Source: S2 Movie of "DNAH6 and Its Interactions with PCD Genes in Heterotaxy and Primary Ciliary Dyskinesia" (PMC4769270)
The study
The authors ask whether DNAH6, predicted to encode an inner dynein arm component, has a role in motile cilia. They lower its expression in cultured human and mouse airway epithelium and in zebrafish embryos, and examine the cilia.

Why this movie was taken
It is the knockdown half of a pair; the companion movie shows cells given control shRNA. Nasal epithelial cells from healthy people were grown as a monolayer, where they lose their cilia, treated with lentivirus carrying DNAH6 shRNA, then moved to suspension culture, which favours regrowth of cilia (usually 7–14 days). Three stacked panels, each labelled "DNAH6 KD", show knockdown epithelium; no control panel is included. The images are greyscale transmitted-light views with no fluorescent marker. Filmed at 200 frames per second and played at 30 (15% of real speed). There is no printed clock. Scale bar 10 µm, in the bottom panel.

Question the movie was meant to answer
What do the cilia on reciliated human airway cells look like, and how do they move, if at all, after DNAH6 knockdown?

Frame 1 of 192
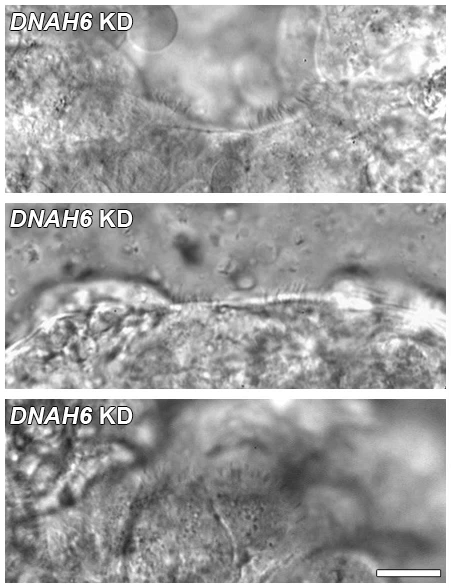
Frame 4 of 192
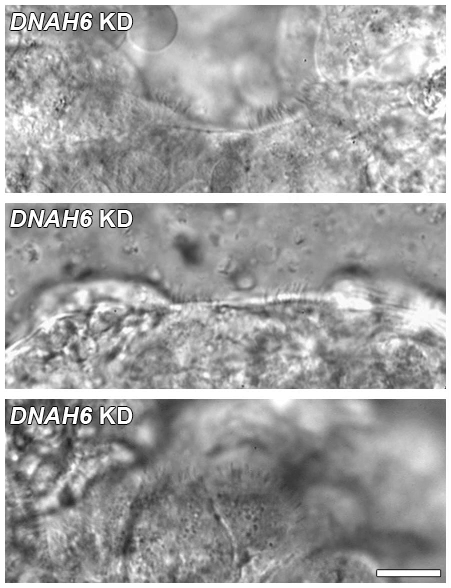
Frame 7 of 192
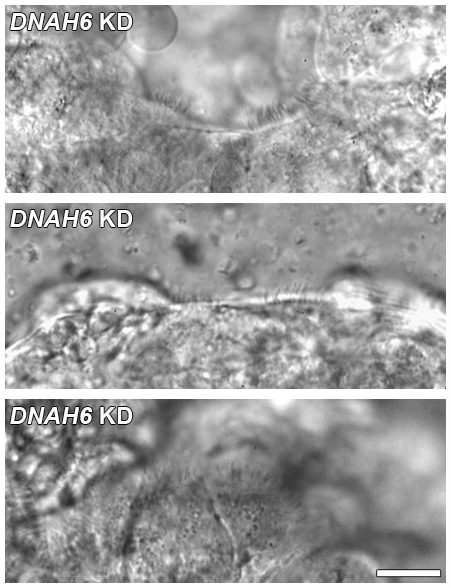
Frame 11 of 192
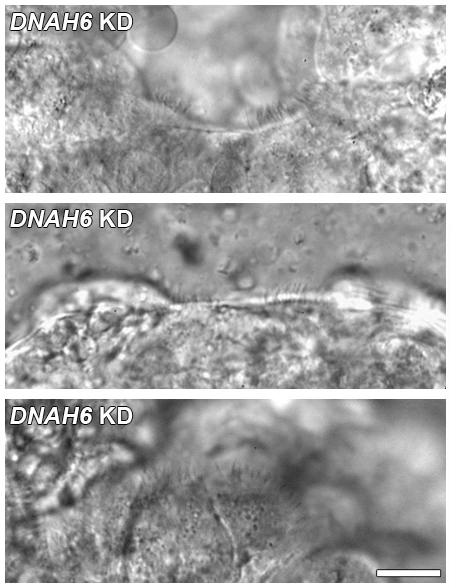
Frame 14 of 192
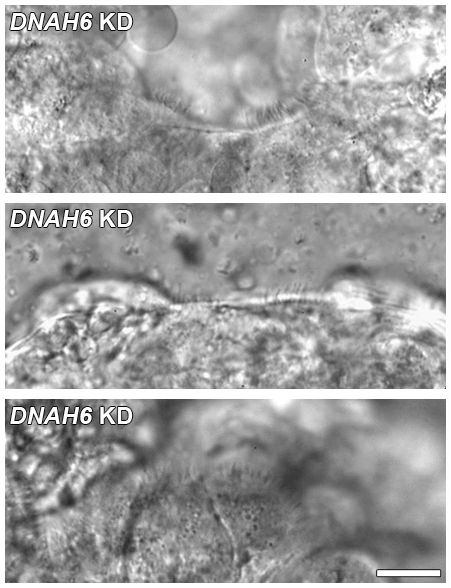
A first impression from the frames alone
The 7.5 Hz and 4 Hz neighbours may share one rate, with the folding cilium counted twice per cycle. The notes give successive fold intervals of about 145, 120 and 135 ms. Adjacent intervals add to 265 and 255 ms, and the neighbour takes about 255 ms between far ends. The rates are therefore close to 2:1. By geometry, a cilium swinging in a plane that contains the line of sight can look end-on twice per beat, once in each direction. The folding cilium could then beat near 3.75 Hz, about the neighbour's rate, with a differently oriented beat plane. This would weaken the claim of different rates side by side and replace it with disordered beat orientation or a phase offset. The contact sheets are too coarse to settle it, and the notes list few intervals, so the double counting is an inference.

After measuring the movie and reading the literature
Neighbouring cilia beat at genuinely different rates
In the one pair of cilia filmed clearly enough, the cilium that folds to a dot 7.5 times a second makes the same one-way movement in all seven folds, so it is probably not a slower cilium counted twice, and its neighbour about 2 µm away swings separately at about 4.2 times a second.

First, the limits. This is one pair of cilia in one panel, filmed for under a second: seven folds and about four neighbour swings. The decisive test, two-plane imaging, cannot be run. One measurement leans the other way: odd folds last 0.6 frame longer than even ones (2 of 35 relabellings), mostly because of fold 4, which starts at a compression key frame.

The question was whether a cilium that shrinks to a dot is being counted twice per beat. If it swings in a plane containing the line of sight, it could look end-on twice, and it would then share its neighbour's rate.

Both cilia are plain at full resolution. The folding cilium stands tilted to the left, turns upright, becomes a sharp dot for 11-12 frames and rises again, every 133.5 +/- 3.3 ms (7.5 Hz). The uneven intervals first noted came from sparse frames. The neighbour cycles in 229-241 ms, about 4.2-4.4 Hz.

A shared rate needs two folds per swing. I count 1.65, 2.09, 1.56, 1.57 on one side and 1.89, 1.84, 1.68 on the other, and the mean stays at 1.71-1.81 across three tracking bands. The first five folds do look nearly 2:1, which explains the suspicion, so brief or weak coupling is not excluded.

Passing end-on in opposite directions would make every second fold run backwards. The direction of travel agrees in 7 of 7 folds; across odd and even folds the correlation is +0.32, where artificially reversed folds give -0.33. Pointing towards and then away from the lens should change focus or place. Odd and even folds are no more different than random groupings (rank 18 of 35), although shifts of 0.2 pixel or blurs of 0.6 pixel would be caught; smaller differences would not. Power at 3.75 Hz is at background. Compression pulses come every 24 frames, folds every 26.7.

So, for this cilium, one fold is most likely one beat. Seen: repeated one-way folds and a rate unlike the neighbour's. Untested: that the dot is an end-on shaft, the beat plane, coupling, and any role of DNAH6.

The source paper says the few cilia are mostly immotile with occasional stiff dyskinetic motion; no beat trace appears in the figures of this experiment. Uncoordinated and circular beating with central-pair loss is known for RSPH1. The control is too crowded for single pairs and its rate map is scattered too. The proposed reading fails; what remains is ordinary disordered beating.

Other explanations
(1) Double counting, passing end-on once in each direction. Predicts alternate folds reversed. For: geometry; early near-2:1 phases. Against: direction positive in 7 of 7 folds; reversed control gives -0.33 across parity. About 4%.
(2) Double counting at the towards and away extremes. Predicts alternating focus, place or duration. For: duration difference, p about 0.06. Against: no image difference at a 0.2 px / 0.6 px blur floor. About 6%; an away/towards pair identical in focus cannot be ruled out in one plane.
(3) Intermittent or weak 2:1 coupling with a slip, compatible with the best explanation. For: first five phases. Against: folds per cycle 1.71-1.81; falling crossings drift one way. Not excluded, about 15%.
(4) Compression pulses every 24 frames. Real, but folds come every 26.7 frames. About 1%; they may still perturb fold 4.
(5) Two cilia alternating at one spot. Against: same place and line each time. About 1-2%.

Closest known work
Nearest opened: PMC4049301 (passages): RSPH1 patients with central-pair loss have stiff, uncoordinated cilia and apparently circular beating from above, at normal mean rates. Same: human airway, disordered beating with central-pair defects. Differs: gene; no pairwise rate or phase in the passages read. Others: PMC4769270 (opened in part), same movie, general dyskinesia only. PMC7147805 (passages): Rsph4a-null mouse trachea cilia rotate. PMC3562218 (passages): traces individual nasal cilia and calls description subjective when beating is partly kept. PMC4113993 (abstract only): Volvox flagella with distinct rates synchronise when close, less when apart. Left as new: only two rates for one pair in this movie; no new principle.

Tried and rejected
Subharmonic power as sole test: blind to time reversal, replaced by the mid-aligned direction test. Onset-aligned odd/even comparison: onset jitter probably leaks in (rank 5 of 35). Darkness-centroid tip trace: noisy, replaced by line-minimum tracing. Row band 460-463: misses the tip. A harmonic fit preferring 2.08 Hz for the neighbour: taken as a half-rate alias. Frequency maps of other movies: cannot resolve single cilia. Box spectra at other fringe points peak from 2.0 to 6.8 Hz, but these boxes are not single traced cilia and were not counted.

